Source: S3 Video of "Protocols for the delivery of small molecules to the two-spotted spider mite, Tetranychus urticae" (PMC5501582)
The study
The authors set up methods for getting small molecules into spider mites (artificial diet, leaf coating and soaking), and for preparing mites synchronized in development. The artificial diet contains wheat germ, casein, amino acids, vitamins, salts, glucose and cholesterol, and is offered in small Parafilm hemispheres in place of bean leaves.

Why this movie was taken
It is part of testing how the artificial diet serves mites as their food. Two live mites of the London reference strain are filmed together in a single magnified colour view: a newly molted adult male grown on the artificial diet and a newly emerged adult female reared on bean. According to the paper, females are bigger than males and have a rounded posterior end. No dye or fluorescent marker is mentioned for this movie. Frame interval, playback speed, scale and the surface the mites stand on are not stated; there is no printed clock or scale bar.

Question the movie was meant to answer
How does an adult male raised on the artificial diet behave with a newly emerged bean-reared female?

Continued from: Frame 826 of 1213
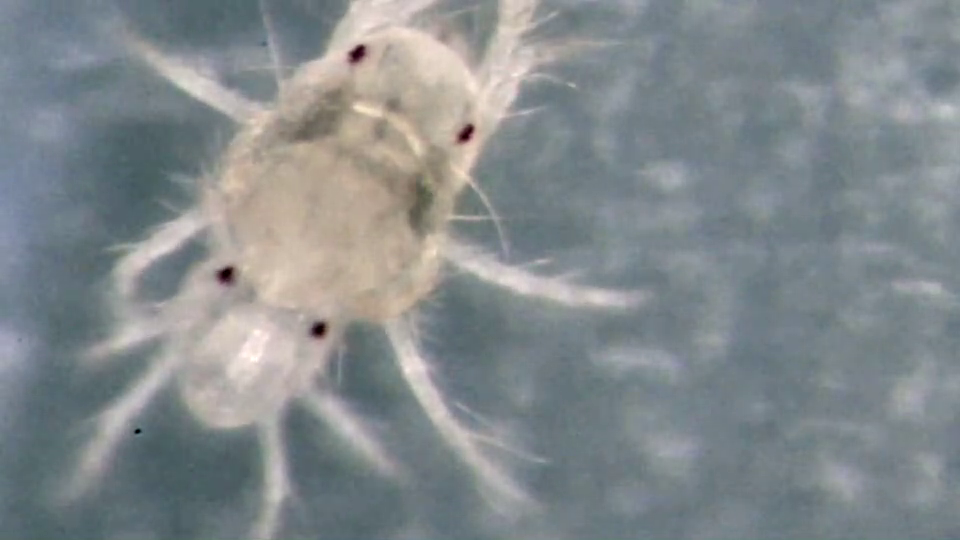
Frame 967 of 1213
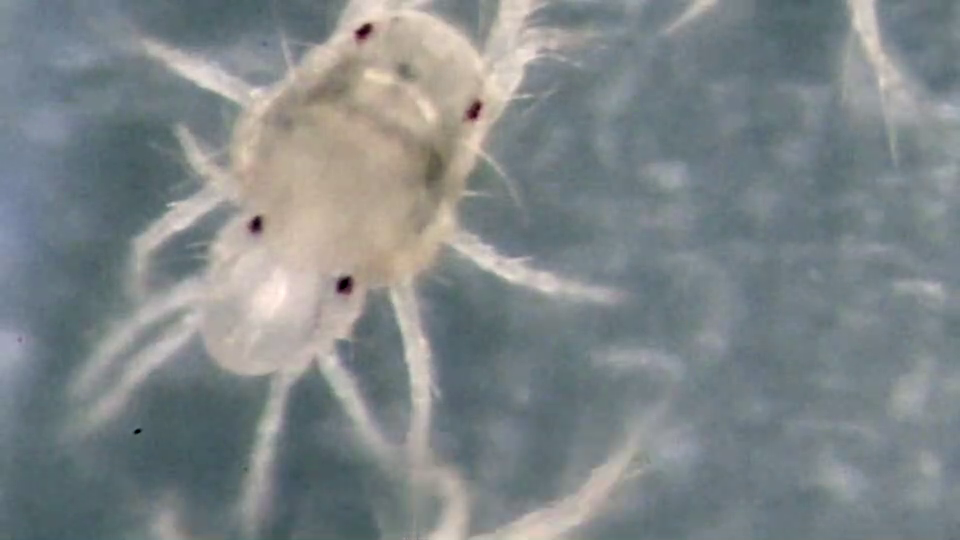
The male pushes further beneath the female and stays in the mating posture while other mites walk up and touch the pair, so the pairing is stable against disturbance. The pair creeps forward early; then she nearly stops while he keeps advancing slowly. His eyespots now flank her hind end, and midway the dark margin between his raised abdomen and her tip is lost from view and stays lost. This is the strongest sign of genital contact since the earlier near-join that failed, although overlap could hide a gap and insertion remains unseen.

A third mite, with very dark gut contents that probably reflect heavy leaf feeding, reaches out a foreleg until its tip appears to meet the female's side foot, then turns away and leaves. She shifts one hind leg inward just afterwards, perhaps in response, but keeps the side foot in place. He does not abandon her, so he is probably held by contact cues. A limb tip emerges at her flank late on, probably his foreleg gripping.

At the end another mite arrives behind the pair while the first visitor's leg is still in view, so it is a different animal. Its legs cross the pair's hind legs, and she bends one hind leg inward, probably in response to touch, but neither partner walks off.

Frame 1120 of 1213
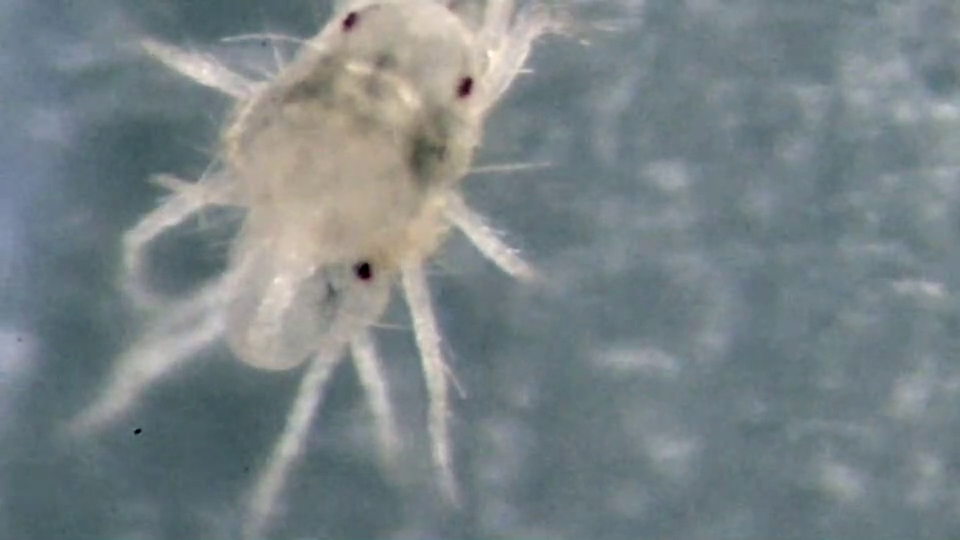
The male stays under the female and rolls without levelling out again, which probably means he is holding a mating grip rather than briefly probing. The roll builds slowly and leans to the opposite side from his earlier tilts beneath her: one eyespot pales as the passing mite draws level, then disappears under her edge well after that mite has gone, while clear body wall opens beside his abdomen on the other side. His abdomen turns narrower and oblique, its pale streak running up to her hind end with no clear margin between them. This strengthens the case for genital contact, though her overlying body could create the same look, and insertion and sperm transfer remain unseen.

The other mite, its gut dark, walks by with its legs crossing the male's hind foot and then the female's hind foot, yet neither partner breaks away. Its broad body and rounded hind end suggest a female, so this is probably not a challenge by a rival male. The mounted female re-extends the hind leg she had drawn in. Later, after the visitor has gone, she pulls a side leg closer and eases slightly forward, probably rebalancing as he twists. A diet-grown male can thus sustain the mating posture through disturbance.

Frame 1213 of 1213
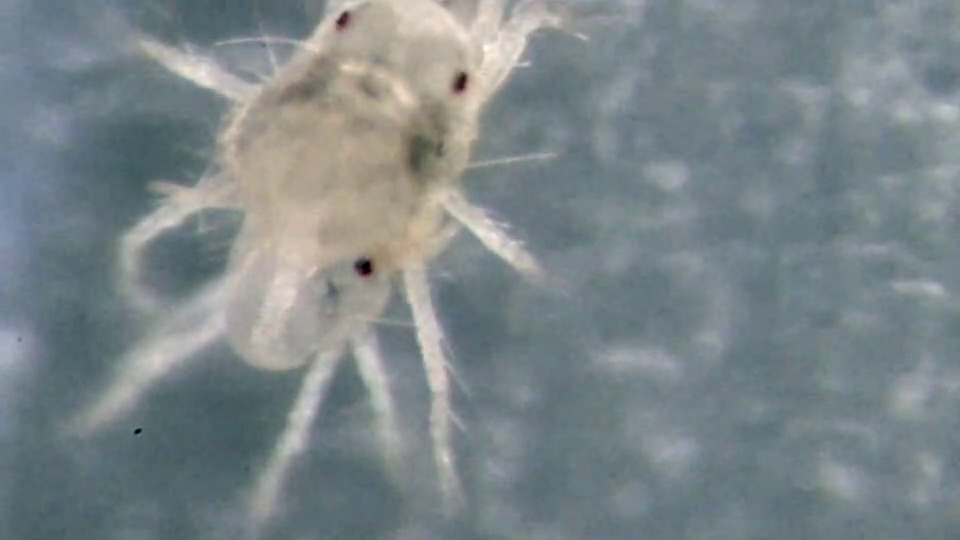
The male now holds still beneath the female, with his body rolled and his abdomen raised. This is the steadiest posture since he slid under her, and it probably means a sustained mating grip. One eyespot stays hidden under her edge, and his abdomen's pale streak still runs up to her hind end with no clear gap. His earlier rolls were followed by levelling; this one is not, so coupling is more likely than continued probing. Insertion and sperm transfer remain hidden.

The female keeps her feet almost fixed, apart from a small stretch of one side foot late on. Only at the very end does her body ease slightly forward and sideways, and he shifts a little with her. She shows no escape attempt, though stillness alone does not prove acceptance.

Across the movie, this diet-grown male tracks a bean-reared female, gets beneath her, arches his abdomen and stays with her while other mites touch the pair. The main steps of the mating approach are therefore present in this pair, although no bean-reared male is shown for comparison. Fertility is untested here; daughters among her offspring would show that sperm had been transferred.

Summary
Spider mite males are known to mate from beneath: the male slips under the female's hind end and curls his abdomen up and forward, bringing the aedeagus to her genital opening. Frame interval is not given, so times are frame numbers. The pale, narrow male, probably the diet-grown one, starts in contact with the female's rear (frame 1), follows her short walk (by 64) and touches her side foot with a raised leg (199–208). He works his forebody beneath her between her straddling hind legs (217–322), and his abdomen bunches from about 271 and rises further by 406. It appears to meet her hind tip at 589, but a gap reopens by 601. He then repeatedly rolls, levels and re-braces his legs while the pair swings and creeps together (601–826). He pushes further under, and the gap is lost from view from about 880–890 onward. He stays while two other mites reach the pair with their legs (862–991), then settles into a deep roll held through 1213. Touch and contact chemicals probably guide him.

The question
The male identified as diet-grown by his pale, narrow body tracks the bean-reared female, gets beneath her, raises his abdomen and keeps adjusting until he holds a steady mating posture. The movie answers the question partly. Courtship and mounting are clear (frames 1–406), as are persistence and realignment (589–826). The last part, from about 890, makes coupling likely, because the margin between his abdomen and her hind end is lost and the posture is sustained. Insertion, sperm transfer and fertility are not visible. She never breaks away, which is compatible with acceptance. One pair without a bean-reared male for comparison cannot show that his performance is normal. At least one visitor looks female, so the movie does not test him against rival males.

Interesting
1. The male's roll changes side. His tilts around 334, 589–607, 682–697 and 742 all dim his right eyespot and are brief; only the last, from about 970, hides the left one, and it alone is held. Docking may need a particular twist, or either side may work. The reversal is clear; its function is a guess. Filming many pairs from below, or freezing pairs in copula for sectioning, would test it.

2. The male's abdomen carries a bright midline streak, probably guanine in the posterior midgut, which runs along the dorsal midline in this species (PMC6142783). The protein-rich diet might increase nitrogen waste, though males on leaves may look the same. I am fairly confident of the tissue, not of a diet effect. Polarized light and guanine assays in diet- and bean-reared males would help.

3. The female mostly stands still, with her hind legs straddling him, and re-places only single legs. A reluctant newly moulted female has been seen pressing her hind underside to the leaf so that the male could not slip beneath (PMC10391926); here he gets under, so she does not block him that way. She may be accommodating him, or simply bracing. My confidence is low. Comparing virgin with mated females, then counting daughters among their offspring, would link posture to receptivity and sperm transfer.

